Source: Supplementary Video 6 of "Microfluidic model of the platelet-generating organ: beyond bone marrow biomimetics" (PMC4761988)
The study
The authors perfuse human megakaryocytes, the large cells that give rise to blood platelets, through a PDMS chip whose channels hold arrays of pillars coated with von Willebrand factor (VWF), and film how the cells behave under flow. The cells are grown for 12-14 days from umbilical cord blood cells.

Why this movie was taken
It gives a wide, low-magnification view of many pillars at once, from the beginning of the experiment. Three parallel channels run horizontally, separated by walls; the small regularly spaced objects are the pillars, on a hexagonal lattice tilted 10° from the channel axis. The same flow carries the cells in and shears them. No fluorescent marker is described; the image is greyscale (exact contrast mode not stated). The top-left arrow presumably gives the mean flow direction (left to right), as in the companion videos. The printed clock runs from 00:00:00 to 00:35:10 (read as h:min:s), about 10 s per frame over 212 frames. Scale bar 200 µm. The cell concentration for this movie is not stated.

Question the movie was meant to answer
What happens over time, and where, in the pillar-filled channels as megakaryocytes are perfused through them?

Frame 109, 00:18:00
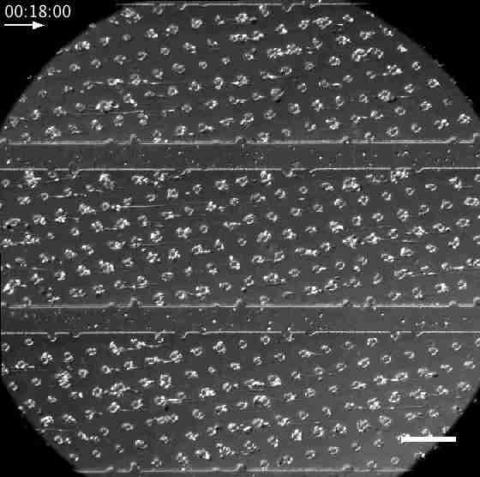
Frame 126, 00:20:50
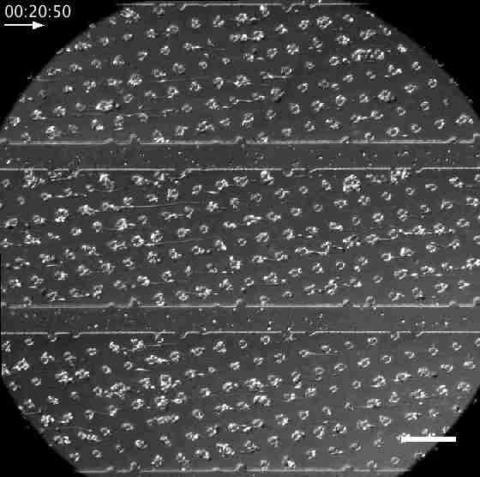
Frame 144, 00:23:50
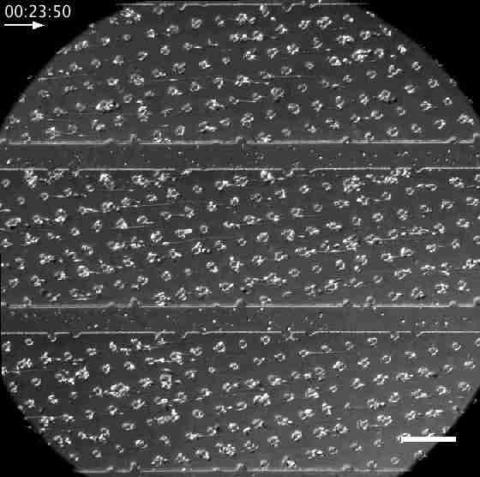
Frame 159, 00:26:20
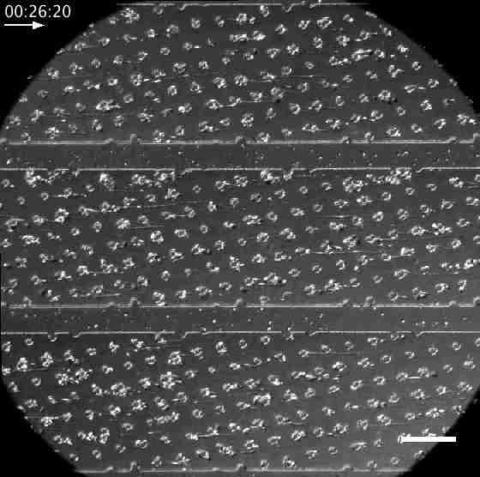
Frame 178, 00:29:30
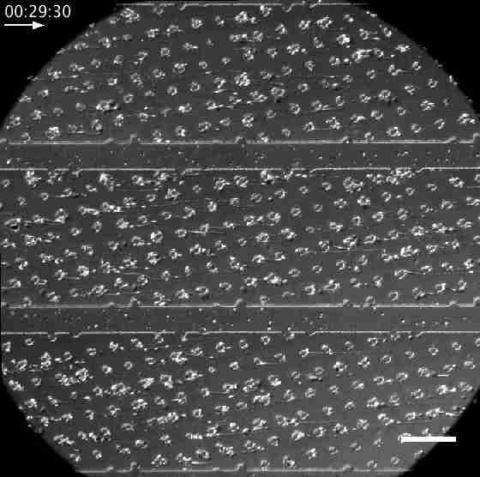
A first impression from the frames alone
Creep of the cell body gives way to fast slip just before body and tail leave together. Seen: one dense body creeps off its pillar at about 0.3-0.4 µm/s for minutes, jumps about 40 µm in one 10 s interval (25:20-25:30) with its tail attached, and is gone by 25:40. Another stretches within about 20 s, moves at about 3 µm/s in open fluid from 30:00 to 30:20, and is gone at 30:30. Inference: the tether yields in two regimes, slow viscous extension and then runaway, perhaps as it thins or its last GPIb-VWF bonds unload onto each other. A simpler alternative is hydrodynamic: the body leaves the slow wake of its pillar and enters the faster stream between pillars. Only two events were followed.

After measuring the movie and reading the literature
Some anchored megakaryocytes speed up before washing away
In a flow chip, five hand-followed platelet-making cells held near pillars moved at 1.5-4 micrometres per second in their last 10-70 seconds, three of them after slower creep of under 1.5 micrometres per second, but 171 of 229 automatically tracked objects vanished without doubling their speed.

Megakaryocytes caught on VWF-coated pillars are stretched by flow. The first reader saw two cell bodies creep, slip fast, then vanish with their tails.

What cannot be tested comes first: no blockade, flow-rate series, membrane label or fast sampling exists for this movie, so the proposed two-regime tether law stays untested.

The first event is real. From 19:50 to 25:20 a body moves at about 0.35 µm/s along an almost straight kymograph line. In the next 10 s it moves about 36 µm with its thread still visible, and is absent in the following frame. The second event is partly as described: a stretched body slides at 1.2-2.6 µm/s for about a minute, fast from the start, and is gone. Three more accelerating cells were picked by eye: one smooth rise to 3.4 µm/s, one jump to 3.9 followed by slowing, one rise to 1.7. No drift or repeated frames explain them.

It is not the rule. Of 229 automatic tracks, mixing cells and beads, 58 more than doubled their speed at the end and 171 did not; 14% of windows inside tracks did so by chance. Paired within tracks, 97 of 167 were faster at the end than usual. Video 5, at 2 s, gives 21% against 13%. Most losses without clear prior acceleration was one of the reader's own refuting conditions, though jumps within one interval can be missed.

Position in the flow matters, but not simply. Objects 10-25 µm behind a pillar centre moved at 0.59 of their usual speed, against about 1 elsewhere, partly because some still sit on the pillar. That is under twofold, against a tenfold slip in event 1. Accelerating ends were nearer pillars, not farther, and event 1 passed a pillar's flank unchanged. The paper's simulation shows strong stretching flow just behind pillars. Free cells are about a thousand times faster than the slip, so bodies are probably still held, or briefly released and recaught.

The source paper already has the core: it says ruptures are usually preceded by brief acceleration, plots it for one cell (Fig. 3b), and shows several steepening length curves in Fig. S4, with text in checks. The small addition is that, in five selected cells, the body itself shows a fast phase before the whole visible cell disappears. Its cause remains open.

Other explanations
1. Bond unloading or runaway thinning of a tether (first reader), about 12%. For: abrupt onset in event 1, smooth run-up in E3. Against: E4 decelerates; bonds and tether diameter unresolved.

2. Hydrodynamic position effect, about 35% as main cause. For: over 2558 windows, relative speed is lower 10-25 µm downstream of the nearest pillar centre (median 0.59, n=586) than in the other position bins (0.98-1.00); relative speed rises with distance (Spearman rho 0.20). This is confounded by cells still sitting on pillars. Against: this difference is under twofold, while the event 1 slip is about tenfold; end ratio does not depend on distance (rho -0.03, p=0.69); accelerating ends are nearer pillars, not farther (median 25.9 against 32.4 µm, p=0.016); event 1 passed alongside a pillar (about 30 µm lateral) without changing speed. It still may contribute: accelerating ends by dx bin were 5/32, 8/39, 22/72, 11/48 and 11/30, highest farther downstream.

3. Rupture then recapture on the next pillar or strand, about 25% for the one-interval jumps (event 1, E4). For: event 1 ends beside another pillar; the paper notes recapture. Against: E4 keeps thread on both sides.

4. Active microtubule-driven change, about 10%; the paper suggests an interplay; untested.

5. Imaging artefact, under 5% for the five followed events; the census does mix beads, bodies and passing cells.

These are not all mutually exclusive.

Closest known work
PMC4761988 (source, opened): same cells and device. Already reports acceleration before rupture. Left as new: the body's own position shows the run-up in 5 cells, and the whole visible cell then disappears.

PMC3667798 (opened): proplatelets and platelets translocate reversibly on VWF at 1800 s-1 and change shape; the passages found give no speed before detachment.

PMC13385270 (abstract only): under flow, platelet bodies detach and leave integrin-rich tethers behind. A lead on tethered detachment; platelets, and the tether stays whereas here no tail is seen to remain.

PMC5567343 and PMC12335590 (abstracts only): VWF activation by tension; actin and VWF-GPIb binding. No cell kinematics in the abstracts. Tether rupture in leukocytes was not searched.

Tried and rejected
Pillar-distance test in a check: invalid (6175 false pillars). Rerun in a check with the 266 pillars of a check (median spacing 77 µm; some cell-laden or missed).

Automatic centroids in a check: jumped to neighbouring cells; replaced by hand-guided tracking, whose guide points were set by eye.

Linker gate rejects 10 px steps, so it undercounts event-1-type jumps; the look-ahead search gave only 16% against 9%.

Spot near x=232 at frames 175-176: passing object, not used.

Bright/dim split (27% against 14%) does not cleanly separate bodies from beads, and n=36 dim tracks is small.

